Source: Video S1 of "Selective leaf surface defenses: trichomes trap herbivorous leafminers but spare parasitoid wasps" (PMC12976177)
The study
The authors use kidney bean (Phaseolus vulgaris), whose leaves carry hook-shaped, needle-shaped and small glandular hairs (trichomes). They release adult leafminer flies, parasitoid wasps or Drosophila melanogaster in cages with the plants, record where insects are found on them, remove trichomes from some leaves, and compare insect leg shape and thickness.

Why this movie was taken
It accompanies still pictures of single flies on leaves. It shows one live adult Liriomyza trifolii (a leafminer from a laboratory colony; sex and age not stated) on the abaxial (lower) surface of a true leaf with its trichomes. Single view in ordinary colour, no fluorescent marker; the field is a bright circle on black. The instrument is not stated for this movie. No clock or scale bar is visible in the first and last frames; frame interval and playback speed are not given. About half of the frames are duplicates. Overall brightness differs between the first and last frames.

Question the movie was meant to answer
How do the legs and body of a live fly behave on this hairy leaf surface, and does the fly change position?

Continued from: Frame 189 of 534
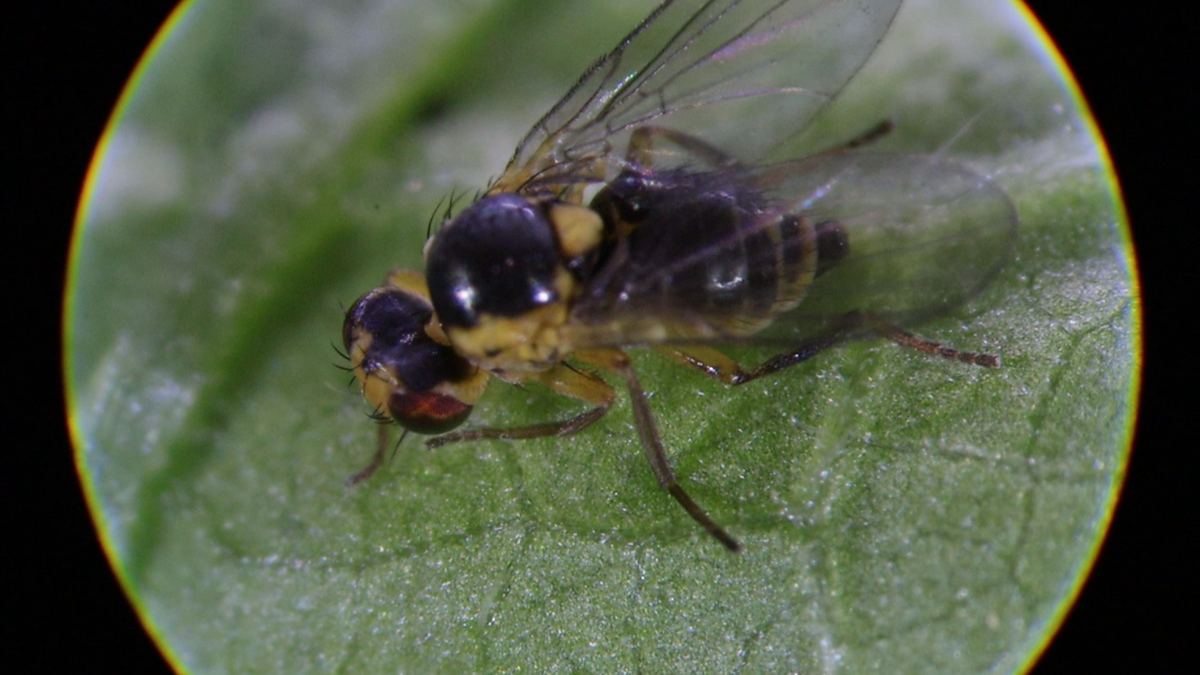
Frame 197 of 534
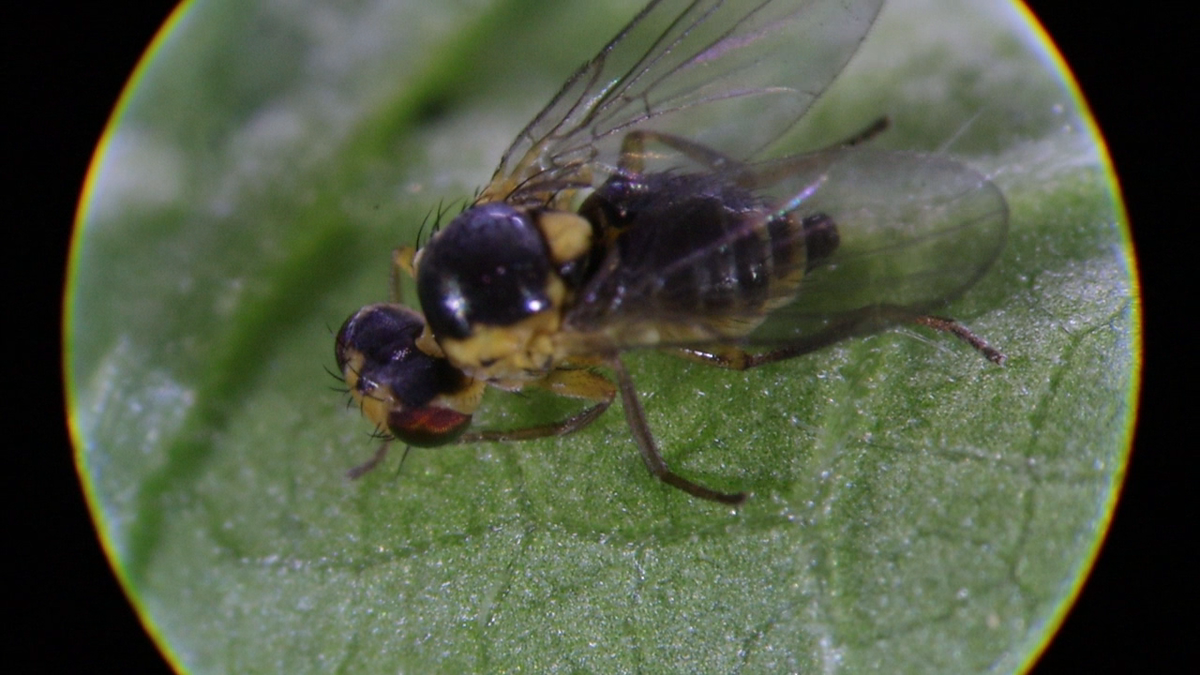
The fly frees a foot: her near midleg's tarsus swings at its joint with the tibia and its tip relocates toward the hind leg and the body. The foot holds its place at first, shifts quickly by about a tenth of a body length, then nearly settles, while the tibia moves much less. This foot is therefore not permanently pinned, so the fixed pivot in earlier notes was temporary. Tarsal muscles probably flexed it, or loading by the body made it slip; the frames do not resolve whether the claws lifted clear of the leaf.

At the same moment the head and thorax dip toward the leaf and move slightly forward, and the far foreleg's knee comes up behind the head. The near hind leg opens at the knee, and its tarsus tips down more steeply onto a tip that stays almost in place, so it may be pushing the body forward against that anchored foot. One foot released and others held, with the hooked hair still over the near foretarsus, fits the start of a step as well as uneven snagging by hairs. The body's advance is small, so this is not yet walking.

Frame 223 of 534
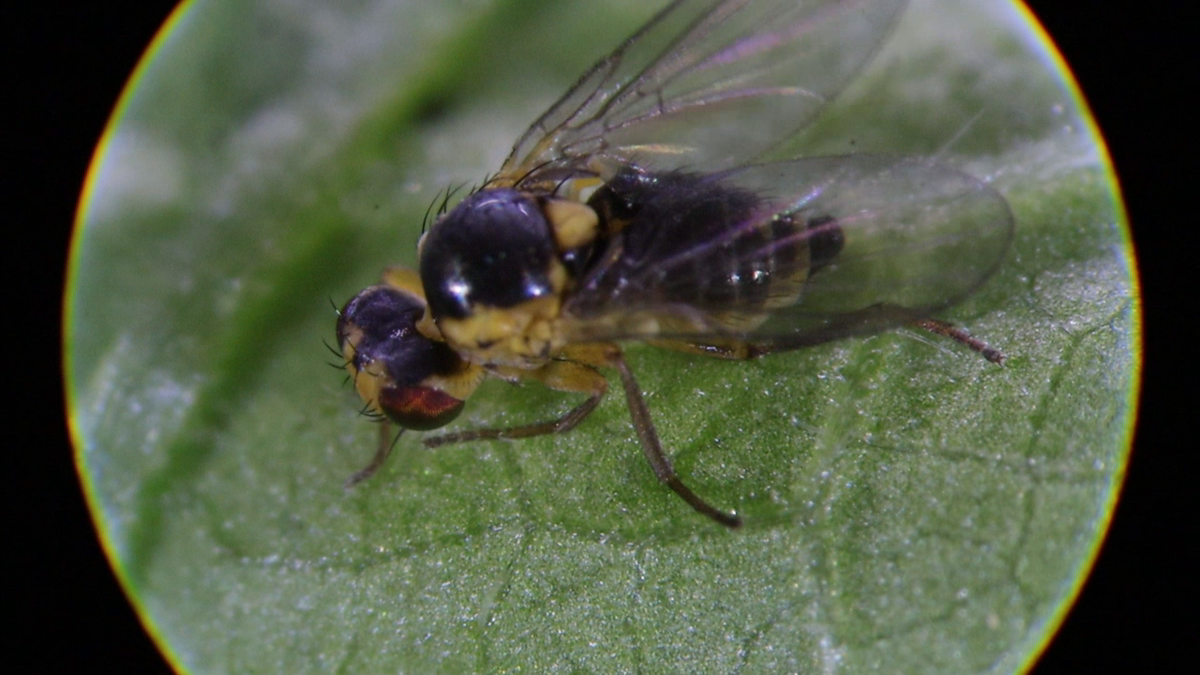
The fly goes from small rocking to a short burst that frees more legs without moving her off the spot. At first the head and thorax sway a little and the far foreleg's knee drops and rises behind the head, while the feet hold. Then both wings blur and the near midleg's tarsus straightens into line with its tibia, its tip moving outward from the body. The leg arched behind the far wing swings down behind the near wing, stretches straight back along the abdomen, flicks its tip up clear of the wings and then passes out of view, probably on the far side; its long stillness therefore did not mean it was trapped.

By the end the wings are sharp again and the head has lifted, exposing the near foreleg's tip in its old place, with the hooked hair still over its tarsal joint. That foot has not stepped. The far forefoot and near hind foot keep their places too. Wing and leg muscles acting together suggest a brief attempt to pull away or regain balance. Repeated effort around the same footholds modestly favours restraint: at the near forefoot a hair is in position to do it, while at the hind foot none is seen and ordinary claw grip remains possible.

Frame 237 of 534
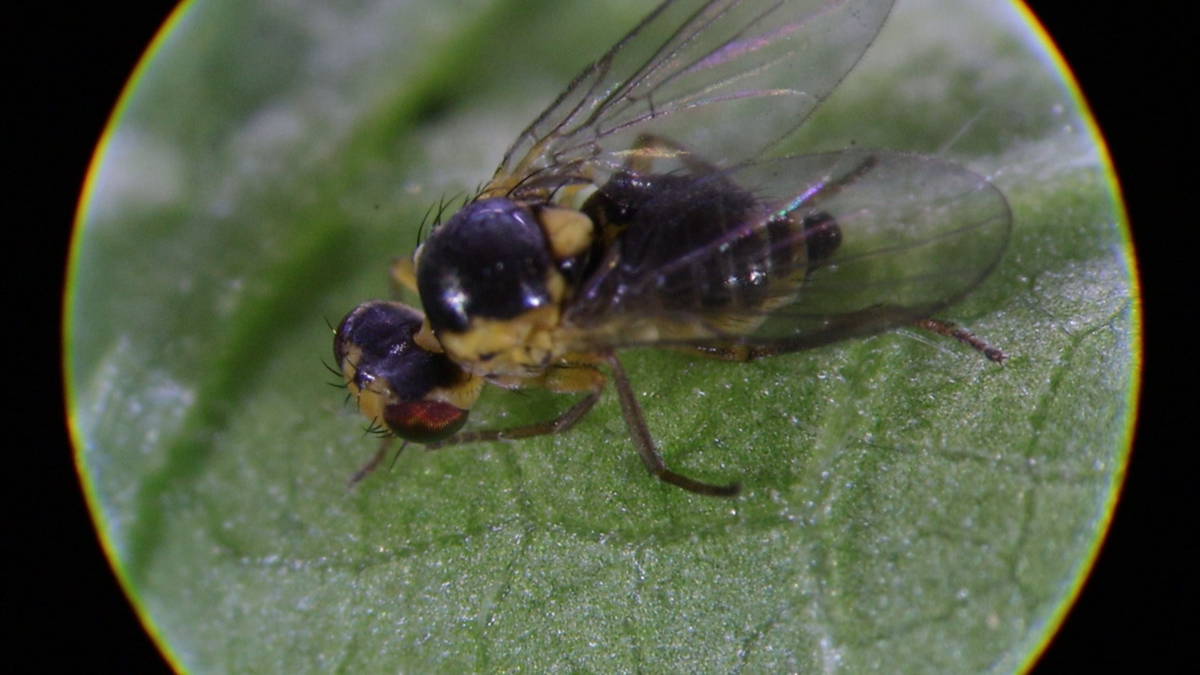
The fly resets most of the posture of her last burst, cycling the same legs without gaining ground. The leg that had passed from view swings back quickly: its tip appears beyond the abdomen, then settles in an arch whose tip now lies lower, behind the near wing instead of clear above it. Its disappearance was therefore a brief excursion, and it has found no lasting foothold that carries the body.

The head and thorax then settle slightly forward and toward the leaf, so the eye covers the near foreleg's tip again. The far foreleg's knee sinks and re-emerges behind the head. As the body lowers, the near midleg's tarsus flexes at the tibia and its tip swings toward the body, undoing its earlier straightening. Tarsal muscles or the shifting load could drive this, so the foot is searching for grip or sliding rather than pinned.

The near foretarsus under its hooked hair, the far forefoot and the near hind foot keep their places through another cycle. Three held feet and two mobile legs fit partial restraint, but also a fly that simply is not stepping.

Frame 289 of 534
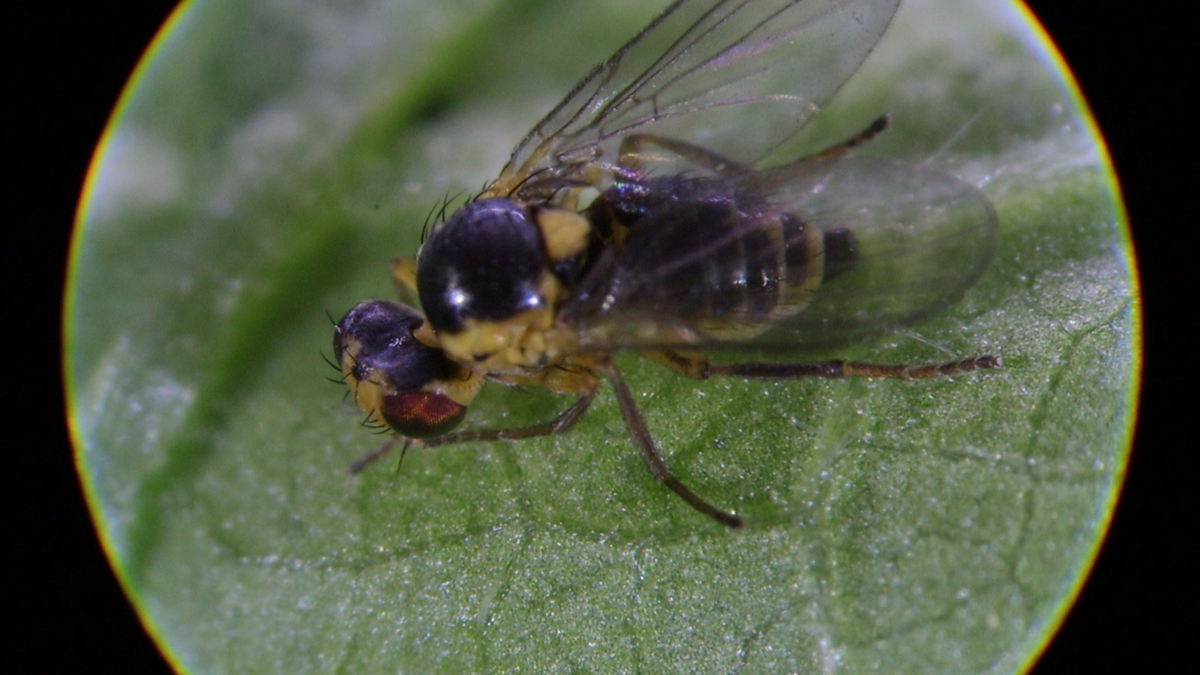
The fly repeats her effort in two bouts and ends by pulling the near hind leg taut, but her body still gains no ground. In the first bout both wings blur strongly and the near midleg's tarsus straightens; she then drops back to her earlier posture and pauses.

The second bout runs as a sequence of legs. The near hind leg moves first: its dipping tarsus is suddenly drawn flat while its tip stays in place. The near midleg's tarsus straightens next, its tip moving outward. The leg behind the far wing then drops, sweeps up as a smear behind that wing, and returns to an arch with its tip clear of the near wing. The near wing lifts back into the higher pose it held early on, a change of posture rather than a stroke. Finally the near hind knee comes down toward the leaf until tibia and tarsus lie in one line.

Hip and knee muscles are probably drawing the hind leg forward against a foot that does not yield. The same stretch was blurred earlier; its clearer repeat strengthens the case for an anchored hind foot. Hooked hairs could hold it, but claws and pads remain possible because no hair is seen gripping it. The near foretarsus also stays put under its hooked hair, and the far forefoot slides only slightly toward the body.

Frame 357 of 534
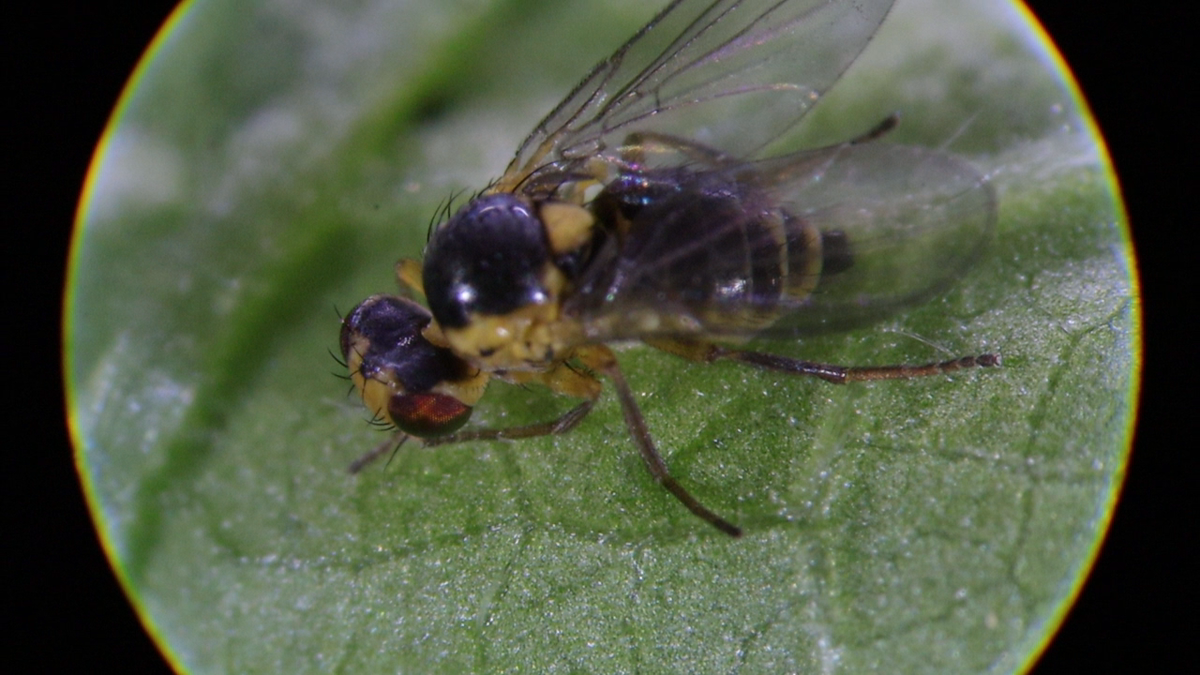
The fly relaxes from her last pull and then rests, without gaining ground. Early in the interval the near hind leg goes slack: it had been drawn straight, and now bends gently where the tibia meets the tarsus, while its tip stays at the same foothold. Head and thorax ease slightly tailward over forefeet that do not move. This is gradual and unblurred, so it probably reflects muscles reducing their pull and the leg joints springing back, rather than another kick.

The near wing also settles a little higher over the abdomen, with no sign of a stroke. The near midleg stays extended with only a slight shift at its tip; unlike the previous cycles, its tarsus does not fold back, so this is not a full reset of posture.

She then holds still to the end. Pulling, slackening and pausing around one hind foothold fits intermittent effort against a restraint, but the rest itself tests nothing, and hairs versus her own grip remains undecided.

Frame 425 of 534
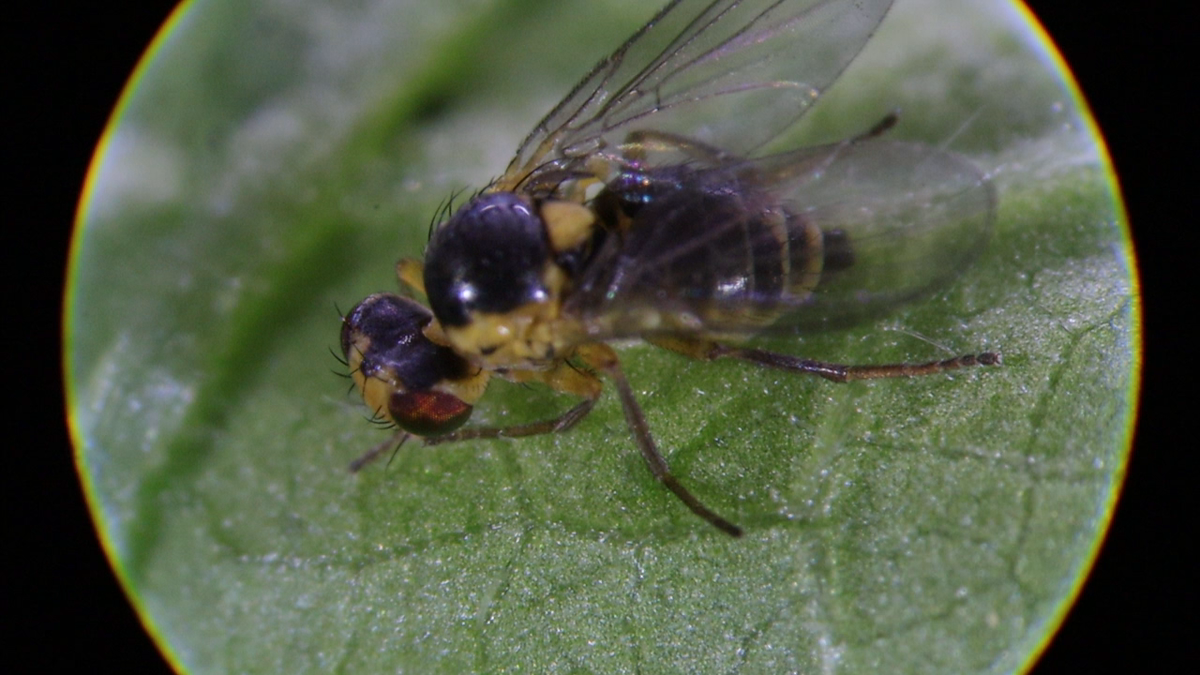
The fly stays at rest through this whole interval, prolonging the pause that followed her last pull. The head, thorax, wings and every visible leg keep their angles and places, and neither wing blurs.

The near hind leg remains only gently bent, with its tip at the same foothold, so she is no longer visibly loading that foot. The near midleg also keeps the extended posture reached in her last bout instead of folding back. Its foot has probably found support there, although contact with the leaf is not resolved.

Long rests between short bouts of leg and wing work are now a recurring pattern. Fatigue, a lull between escape attempts, or ordinary standing could each produce it. Because nothing pulls on the hind foot, this stretch adds no evidence on whether hairs or her own claws and pads hold it.

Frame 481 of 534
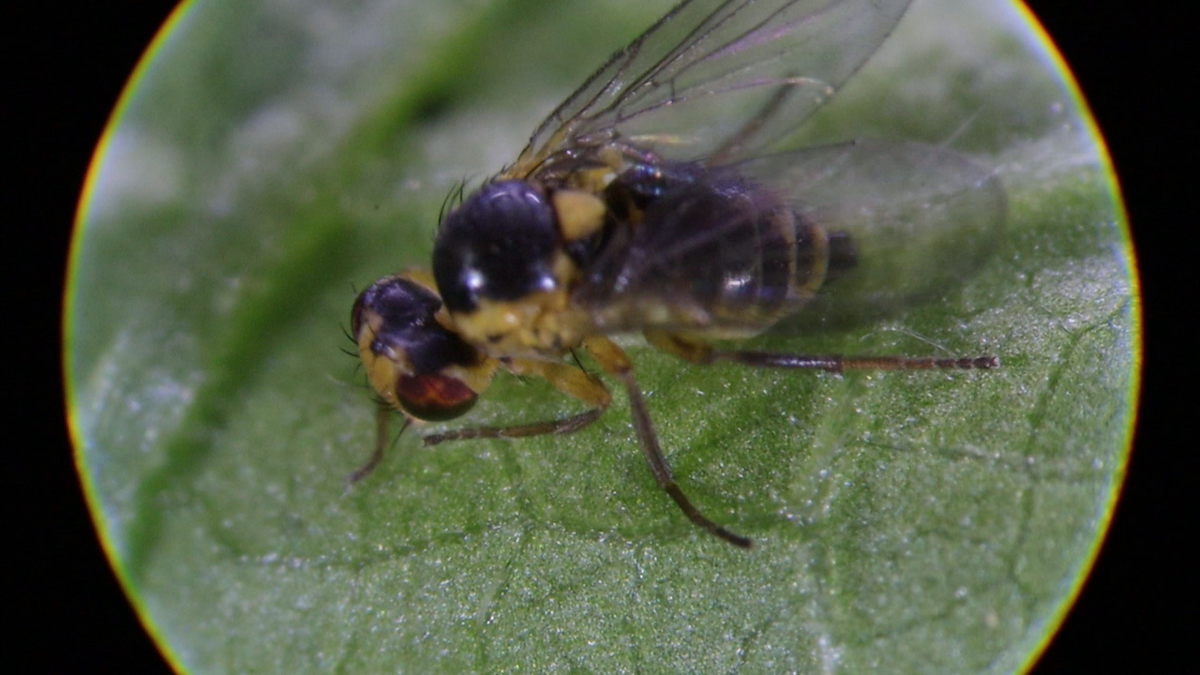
The fly breaks her long rest with another abrupt burst, repeating the earlier pattern without leaving the spot. She stays still until close to the end. The head first dips briefly; then it lifts from the leaf and the head and thorax slip tailward, uncovering the near foreleg's tip. The near foretarsus stays where it was, with the hooked hair over its joint, while the far forefoot slides back out by about two percent of body length and then holds. The forelegs are probably pushing or bracing.

The arched leg behind the far wing opens outward and now shows as a smeared limb through that wing, again free to swing. The near midleg's foot shifts slightly outward. The near wing's outer part is softer, probably a small stroke.

The near hind tarsus straightens into line with the tibia again, yet its tip keeps its foothold. Because the trunk moved toward that foot, which alone should slacken the leg, muscles at the hip and knee are probably drawing it taut. This third stretch strengthens the case for a firmly held hind foot, but no hair is seen gripping it, so hooks versus claws and pads remains open there.

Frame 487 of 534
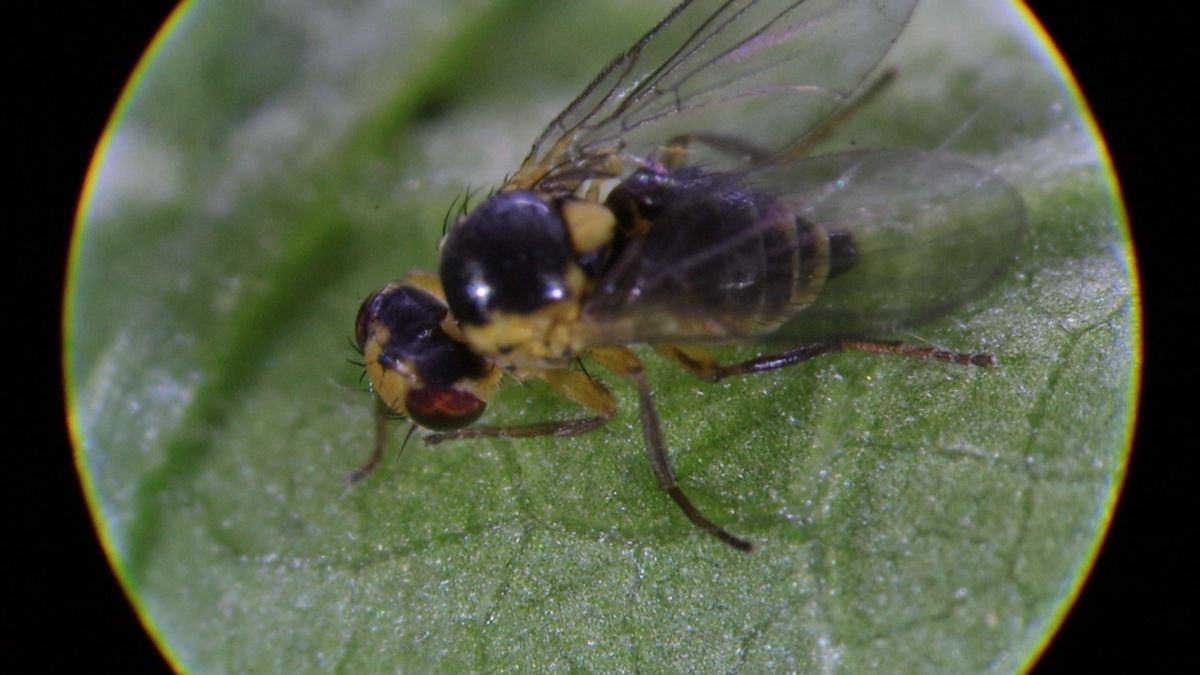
The fly comes out of the pull by letting her trunk slide a little farther tailward and toward the leaf, over feet that do not step. Both forefeet, the near midfoot and the near hind foot keep their places, so the legs take up the shift at their joints. The near hind leg, drawn straight at the start, slackens progressively and ends bent at the knee and where the tibia meets the tarsus. The body moving closer to the foot would do this even if the muscles simply eased off, so it is release of tension rather than a new pull.

The leg behind the far wing moves fastest. It stays stretched up behind that wing as a faint limb, then folds abruptly into an arch with its end projecting toward the wing's edge, again an excursion that produces no step.

Pull followed by slack around one unmoved hind foot now repeats an earlier cycle, modestly favouring restraint. The unloaded foot does not lift afterwards either, but whether she tried to lift it, and what holds it, cannot be seen.

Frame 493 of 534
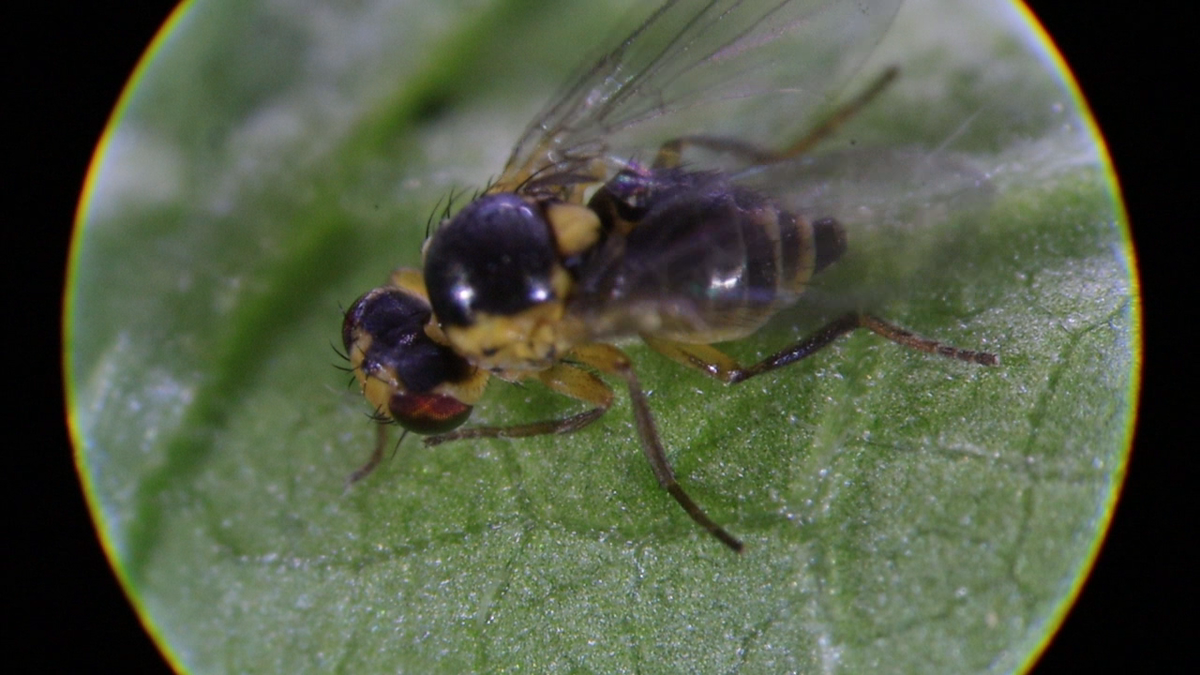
The fly switches from pulling backward to driving forward with her wings and hind leg, but no foot takes a step. Head, thorax and abdomen slide forward by about three percent of body length, fastest early and then slowing, over forefeet that keep their places. The far wing blurs, sharpens and blurs again, and by the end the near wing's outer part is smeared too, so brief small strokes accompany the movement.

The near hind knee moves back toward its foot, uncovering more of the femur, and the ankle rises into a sharper bend, while the tarsal tip stays at the same foothold. Hip muscles are probably swinging the femur back, pushing the trunk forward against that foot. The near midfoot shifts only slightly, and the arched leg behind the far wing holds its pose.

This closely repeats her first wing bout, so she probably rocks between backward and forward effort around the same footholds. The hooked hair stays over the near foretarsal joint through both the backward and the forward phase, which favours restraint there. At the hind foot, hooks and her own grip remain indistinguishable.

